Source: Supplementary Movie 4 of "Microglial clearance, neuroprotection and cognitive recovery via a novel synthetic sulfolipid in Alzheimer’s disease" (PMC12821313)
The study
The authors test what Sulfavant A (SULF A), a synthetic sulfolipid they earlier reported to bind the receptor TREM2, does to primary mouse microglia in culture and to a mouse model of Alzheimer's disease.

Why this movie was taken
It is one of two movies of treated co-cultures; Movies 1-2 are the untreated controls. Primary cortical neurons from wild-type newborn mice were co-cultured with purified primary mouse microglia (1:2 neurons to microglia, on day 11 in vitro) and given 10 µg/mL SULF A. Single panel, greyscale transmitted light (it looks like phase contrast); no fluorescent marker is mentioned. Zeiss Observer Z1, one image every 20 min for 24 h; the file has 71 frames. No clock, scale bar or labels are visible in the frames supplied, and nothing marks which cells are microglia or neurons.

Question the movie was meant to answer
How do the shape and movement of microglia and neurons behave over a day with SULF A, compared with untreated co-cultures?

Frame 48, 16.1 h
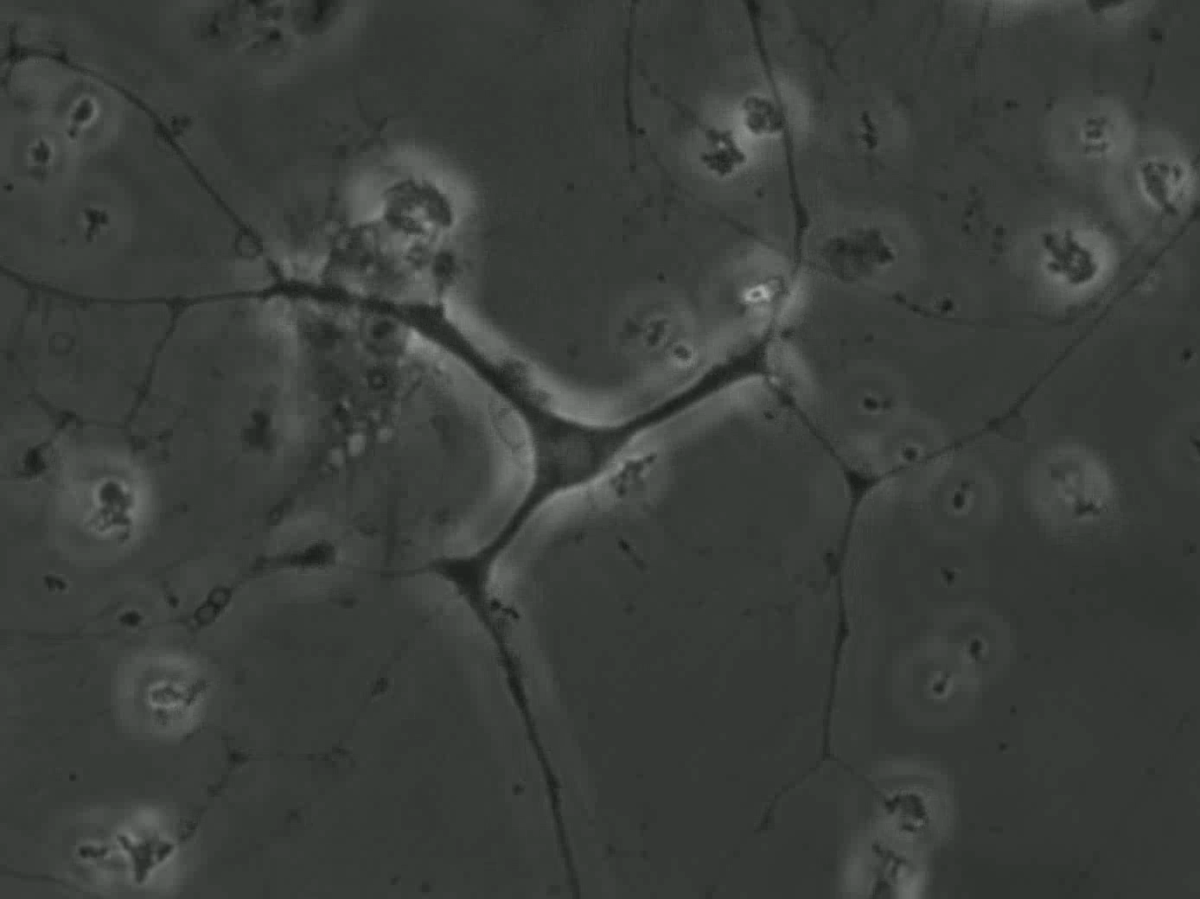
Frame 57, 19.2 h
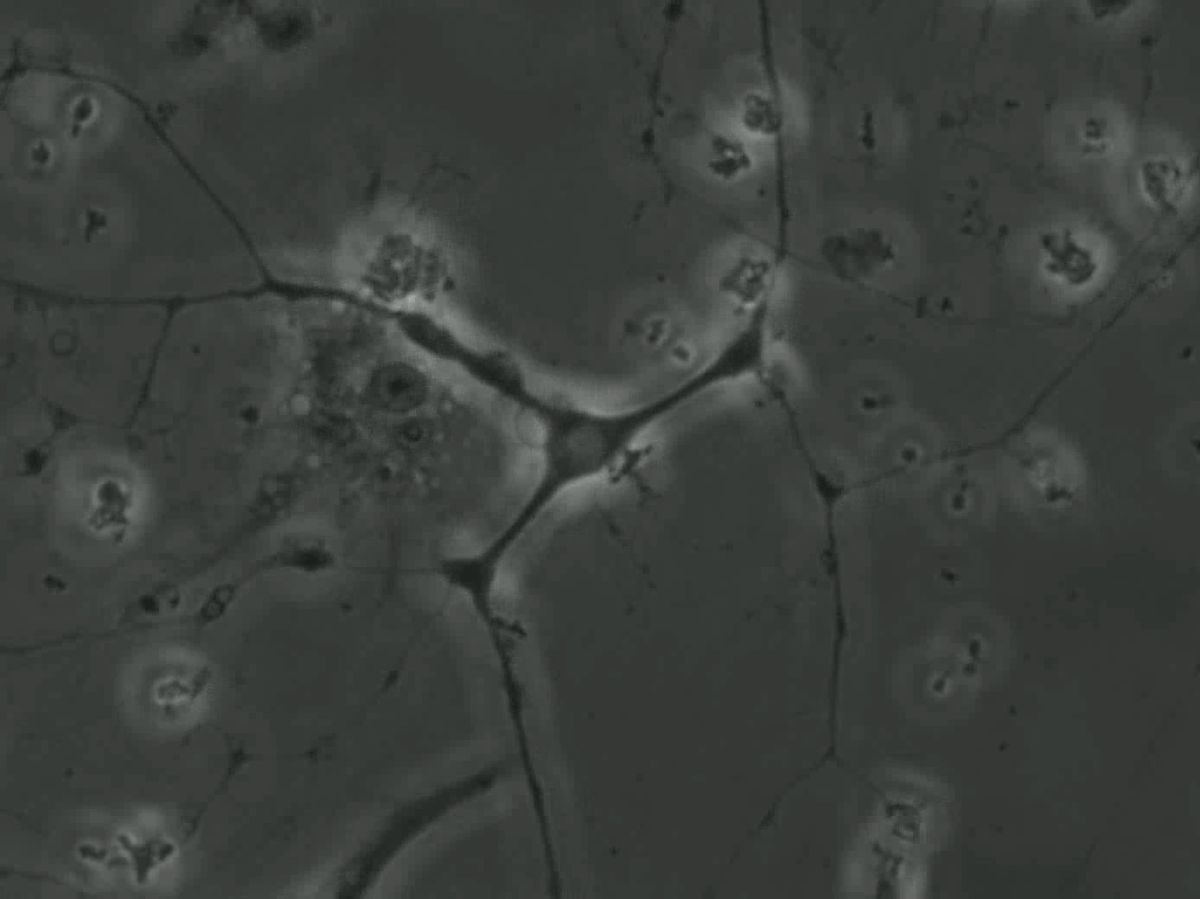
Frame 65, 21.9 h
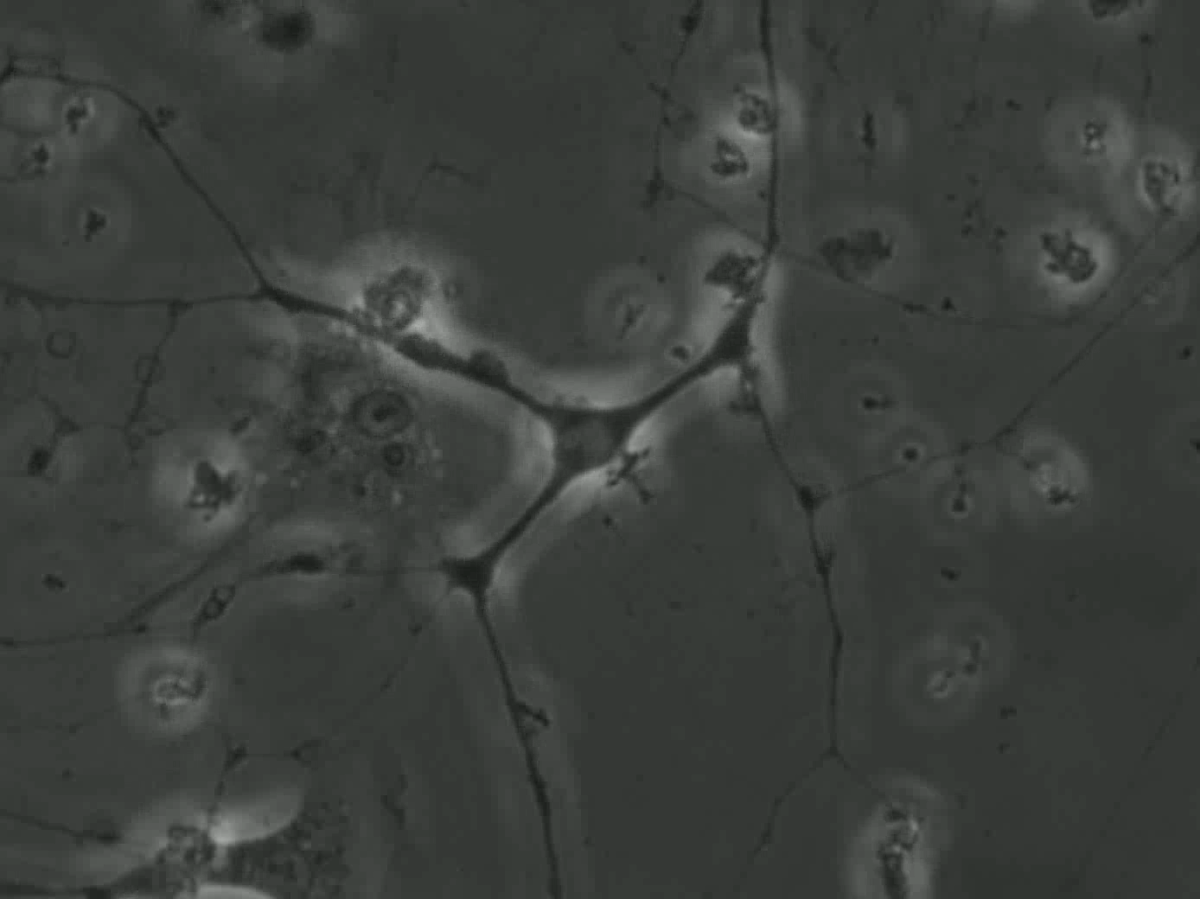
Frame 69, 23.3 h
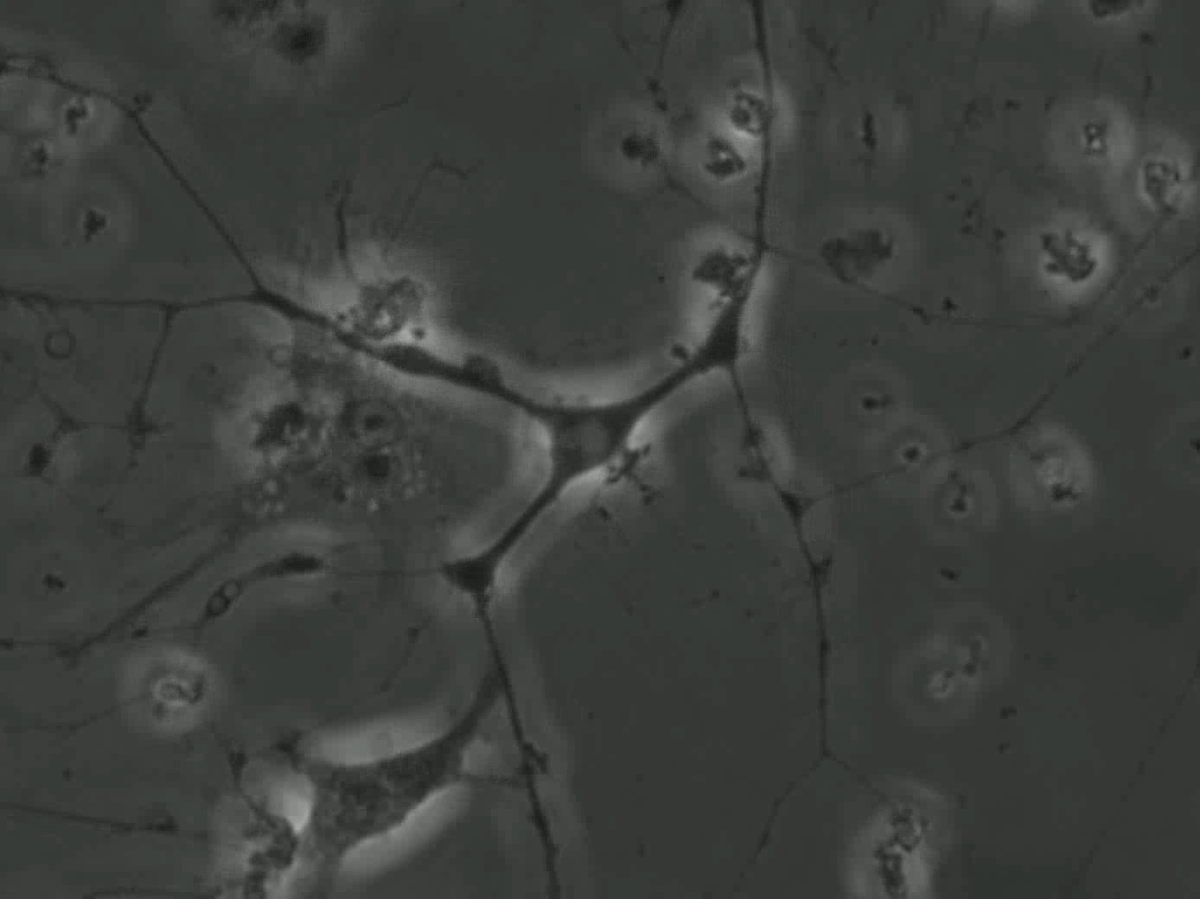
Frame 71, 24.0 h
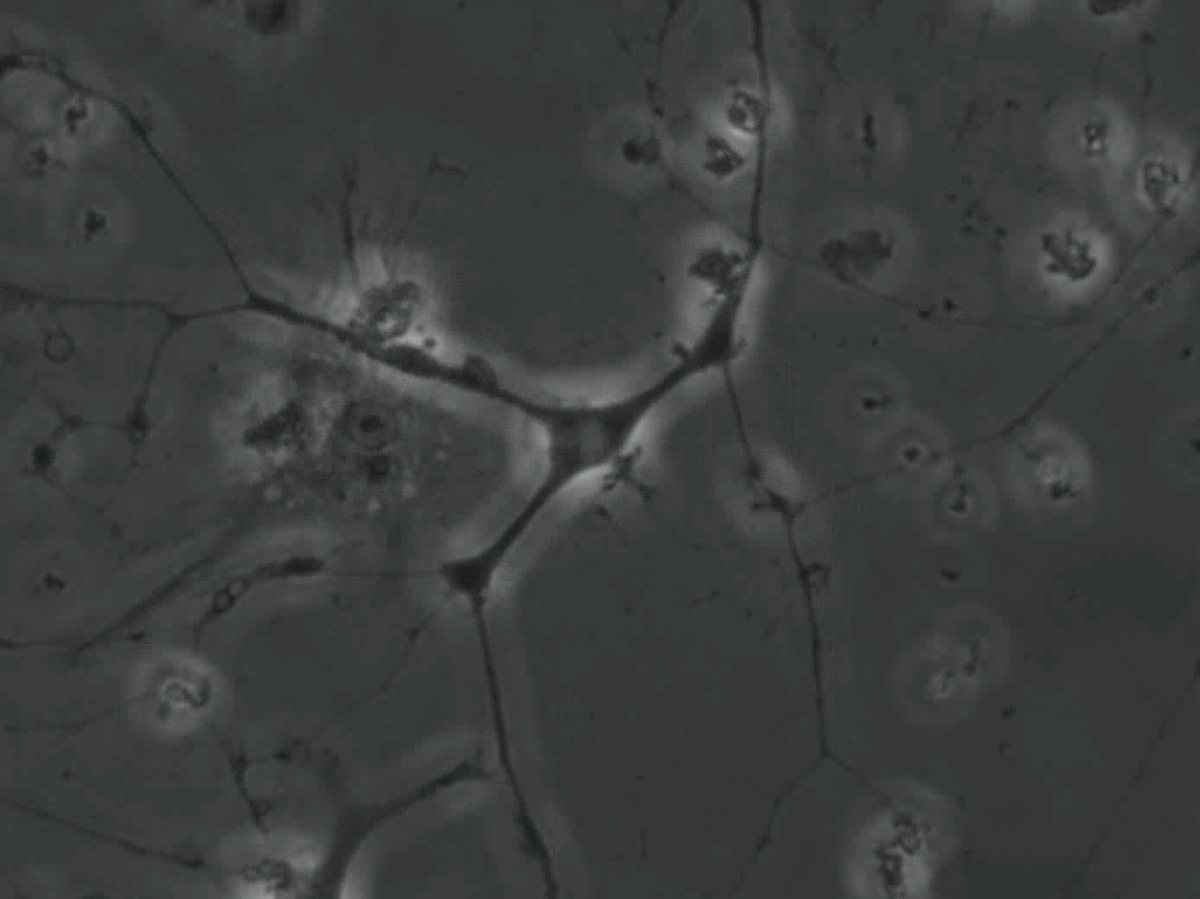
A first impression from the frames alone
A lasting spindle-shaped swelling appears in the neurite where the phagocyte tugged and crossed, with a thin segment beyond it. Seen: this neurite is fairly smooth and tapered before 13 h. It kinks at the tether from about 14.4 to 17.1 h. From 17.8 h a dark fusiform swelling sits there, with an abrupt step to a thinner outer neurite, and it lasts to 24.0 h. The notes call the neurite unbroken, but intact continuity need not mean no effect. Established: mechanical strain or blocked transport can make focal neurite swellings. Inference: contact may have locally stalled cargo or disturbed microtubules. The swelling could instead be phagocyte residue left on the neurite, or a body that slid along it.

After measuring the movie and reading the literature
Neurite bulge after a phagocyte crosses it
In one of four phagocyte contacts examined, a nerve-cell branch kept a modest bulge where it had been bent and crossed, but similar bulges formed without visible contact on two branches in an untreated culture, and the branch beyond the bulge did not become thinner.

What cannot be tested comes first. There is no neuron label and no transport marker, so neither the cause of the bulge nor the identity of its dark material can be settled here.

What is seen: one neurite, in one movie, is bent by a phagocyte and then keeps a spindle-like thickening. The bend rises from at most about 11 degrees to 33 degrees by frame 44 and is largely gone by frame 50. Width at the site rises from about 14 px to 18-21 px with local background correction, and also rises when distance is measured from the fork instead of the soma. The thickening starts about 14.7 h, earlier than reported.

Several measurements went against a strong reading. With the corrected method the site is only 1.1-1.2 times as wide as its inner neighbour; my first figure of 1.5 was inflated by phase-contrast glare. The outer segment did not newly thin: 11-12.5 px before, 10.5-11.5 after, and a calibre step was there before the bend.

Contact followed by a new lasting bulge was seen in 1 of 4 contacts I could examine by eye: this one, but not a touch or a later push on the lower neurite of the same neuron (follow-up after the push only about 1 h), nor the crossings of a thick trunk in the other treated movie. Conversely, two neurites of one neuron in an untreated control formed spindles with no visible phagocyte on them. Those control spindles are not perfect matches: they sit near the soma, their peak wanders, and they are gone by frames 60-62 as the soma elongates.

On this neurite the base thinned while the site thickened. I therefore favour ordinary redistribution of cytoplasm, with the bend perhaps fixing where it stopped (50%). Contact-induced swelling (25%), attached phagocyte material or a sliding fragment (20%) and optics alone (5%) remain. Nothing here bears on SULF A, transport block or microtubule damage.

The paper does not describe this. Fig. 2C shows other fields, and the text passages and both supplements are silent on it. The nearest work I opened shows that transverse compression produces varicosities in cultured axons within seconds; in slices, microglia come to axons after they swell. All that is left as new is a possible cell-made version of the first, on a single event. Labelled neurons with many scored crossings and matched uncontacted sites would decide it.

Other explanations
1. Contact caused a true swelling by bending or compression (about 25%). For: place, timing and persistence after straightening. Against: 1 of 4 contacts; contact-free spindles on 2 control neurites; calibre step and knob precede the bend; local contrast only 1.1-1.2 fold; published mechanical varicosities appear in seconds and dendrites resist. Stalled cargo and microtubule damage are untested.
2. Phagocyte residue or a sliding fragment stuck to the shaft (about 20%). For: a nub at the bend apex points at the phagocyte in frames 44-52; a round body docks nearer the soma on this neurite; dark bodies slide along the lower neurite in frames 52-71. Against: the later spindle looks smooth and as dark as the shaft.
3. Optical artefact only (about 5%). For: glare alters measured widths, and the contrast shrank when I corrected for it. Against: the rise at the site survives that correction and both registrations.

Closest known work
Nearest: PMC8785443 (passages opened). Fluid puffing (transverse compression) induces varicosities in cultured cortical axons within about 5 s, with partial recovery; dendrites more resistant. Same: focal swelling after transverse stress. Differs: no microglia, labelled axons, much faster. Left as new: only a crawling cell as a possible source of the stress, on one event.
PMC9406316 (passages opened): uneven support gives axon varicosities in healthy cultures, and baseline density is not zero. Differs: thin axons on EM grids.
PMC4916329 (passages opened): axons swell first, then microglial processes arrive and wrap them; dendrites do not swell. Differs: order reversed, slices, activity-driven.
PMC5741660 (passages opened): actin waves leave the neurite base at 2-3 um/min in DIV1-2 neurons. Differs: far faster, younger neurons.
PMC7886671 (opening only, not opened): review of rapid, reversible axonal varicosities.

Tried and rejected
Template tracking drifted; replaced by hand-set endpoints and a minimum-cost path, which still jumped in 15 of 71 frames, now dropped. Fixed threshold read zero in halos. Fixed-background half-depth width overstated the swelling's contrast and the base thinning; superseded by local-flank width. Thin outer segment as a new effect: rejected. A steady outward-moving control spindle: rejected, its peak wandered. Contact tally is by eye, unblinded and too small for statistics; MOESM4 gave no scoreable crossing.

